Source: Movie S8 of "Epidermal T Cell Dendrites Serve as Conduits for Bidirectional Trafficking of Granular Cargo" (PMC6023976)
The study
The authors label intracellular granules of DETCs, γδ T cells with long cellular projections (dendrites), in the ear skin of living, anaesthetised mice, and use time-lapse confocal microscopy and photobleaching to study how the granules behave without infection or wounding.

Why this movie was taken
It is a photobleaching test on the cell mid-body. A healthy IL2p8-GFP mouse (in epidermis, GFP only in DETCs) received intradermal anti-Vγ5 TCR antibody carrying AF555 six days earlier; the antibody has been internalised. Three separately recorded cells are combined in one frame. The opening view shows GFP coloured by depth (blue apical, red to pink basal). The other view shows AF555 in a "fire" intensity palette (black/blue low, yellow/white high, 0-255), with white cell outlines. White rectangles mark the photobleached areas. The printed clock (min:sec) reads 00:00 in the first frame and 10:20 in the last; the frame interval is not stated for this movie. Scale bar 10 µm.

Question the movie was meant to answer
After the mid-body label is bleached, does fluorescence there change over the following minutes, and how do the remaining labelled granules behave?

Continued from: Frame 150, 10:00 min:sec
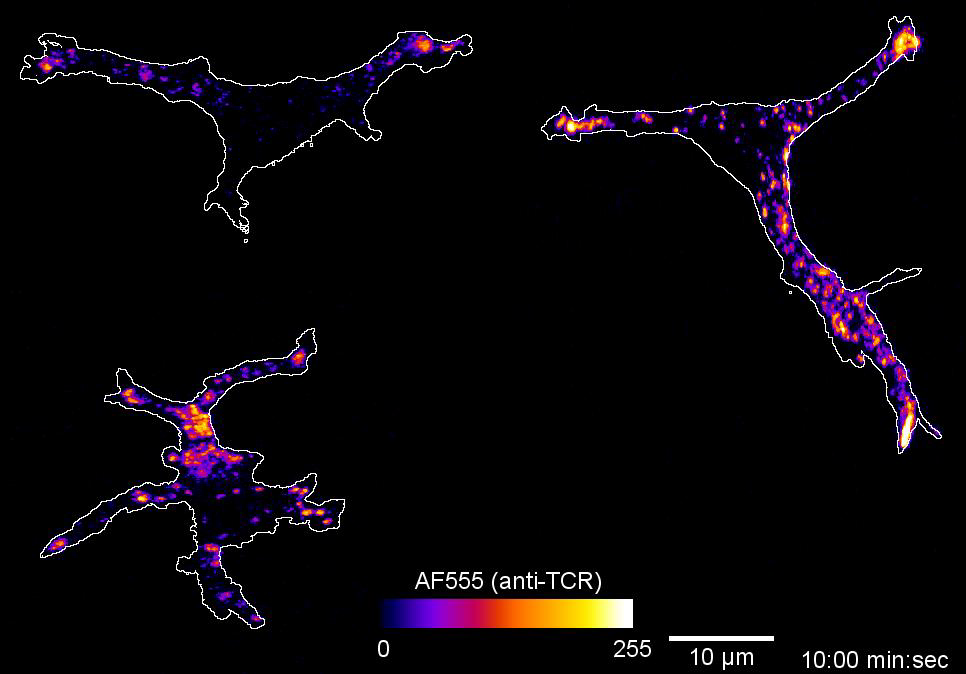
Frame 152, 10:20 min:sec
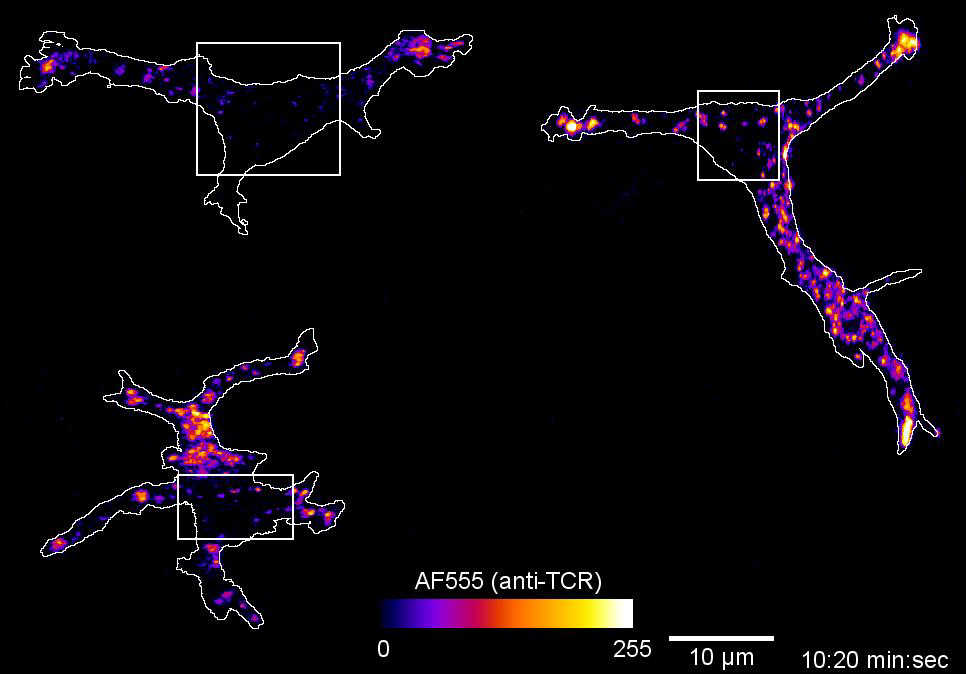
The DETCs end with slight mid-body recovery, while granules elsewhere keep moving. With the bleached areas marked again, the long-dendrite cell shows a scatter of discrete AF555 spots across the upper body and beside the dendrite junction, but the lower body is still almost empty. The branched cell has a similar scatter of distinct spots; in both, signal is below about a tenth of its pre-bleach level. The third cell has only faint specks, on a baseline too weak to judge well.

Even in these last 20 s, the side-tip streak breaks into separate granules, and the third cell's brighter apical cluster loosens. In the bulb, granules ring a dark patch about 2 µm wide, perhaps an organelle that excludes them. A faint AF555 spot now lies partway along the thin process, so a little cargo may be starting to enter it.

Granules are therefore mobile but mostly shuttle locally, with little net supply or label exchange across the body. Bleached granules may move too, unseen. Such confinement could keep receptor-bearing compartments near dendrite ends, though this test does not show that function.

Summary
DETCs keep internalised anti-Vγ5 antibody in discrete granules, probably endosomes or lysosomes, along bodies and dendrites that span the epidermis. By 00:20, bleaching had left 2% or less of the mid-body AF555 display signal in all three cells, which otherwise stayed intact. The sharp borders fit label held in granules rather than free dye. Individual spots entered the margins from 00:40, and some came and went within 20 s. In the long-dendrite cell, a group reached the mouth of the side dendrite by 04:20, and scattered spots crossed the upper body from about 05:00, but the lower body was still almost empty at 10:20. The branched cell gained distinct spots from 03:20, some near the middle of the bleached area by 06:40. The third cell gained only faint specks.

Meanwhile, unbleached granules moved throughout. They gathered and dispersed at dendrite ends, rearranged in the bulb and lined up along the edge of the body. The cells also remodelled: the long dendrite's end withdrew while a thin process grew from its basal shaft by 10:00. Overall, granules moved actively but mostly locally, probably by interrupted, back-and-forth transport.

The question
Mid-body fluorescence changes only slightly. Display signal in the bleached area rises from under 1% of the pre-bleach level at 00:20 to about 4–9% after 04:00 in the long-dendrite cell, and from about 2% to 6–12% in the branched cell, then stops climbing. The third cell fluctuates at about 4–10% of a faint baseline. No bleached area refills. Remaining granules stay mobile and cluster, loosen and shift in the dendrites; few enter the body and stay (04:20, 06:40, 10:20). Spots rather than haze favour arriving granules over dye exchange.

The movie answers clearly how remaining granules behave, but only partly the question of recovery. These values come from a compressed display, the third cell's baseline is faint, and weak spots could be incompletely bleached or newly in focus. Individual paths are unresolved, and movement of bleached granules is invisible. In the companion movie of bleached dendrite ends, two of three ends regained roughly 20–30% by 07:40, so mid-bodies may refill more slowly than ends, but those are different, few cells.

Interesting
1. Granules cluster reversibly at dendrite ends: the side-tip mass is compact at 06:40 but separate spots at 10:20. Tips may capture and release cargo. The behaviour is clear, its purpose unknown. Fast tracking with a lysosome marker and a tight-junction reporter would test this.

2. Granules form rows along one curved edge of the long-dendrite cell's body (04:20–06:40), between two dendrites. Microtubule tracks might link dendrites while bypassing the body centre. I am moderately sure of the alignment and unsure of the cause. Tubulin imaging, local nocodazole and photoactivated granules would test it.

3. The apical end of the long dendrite withdraws about 6 µm from 00:20 to 10:20, its bright granule mass staying near the tip, while the basal shaft opposite the bulb extends a process of about 6 µm that shows no clear granules until a faint spot at 10:20. Granule delivery may lag behind protrusion, and this tip may have lost anchorage. The withdrawal is clear, but it is one cell and photodamage is possible. Unbleached controls with actin and ZO-1 reporters would help.

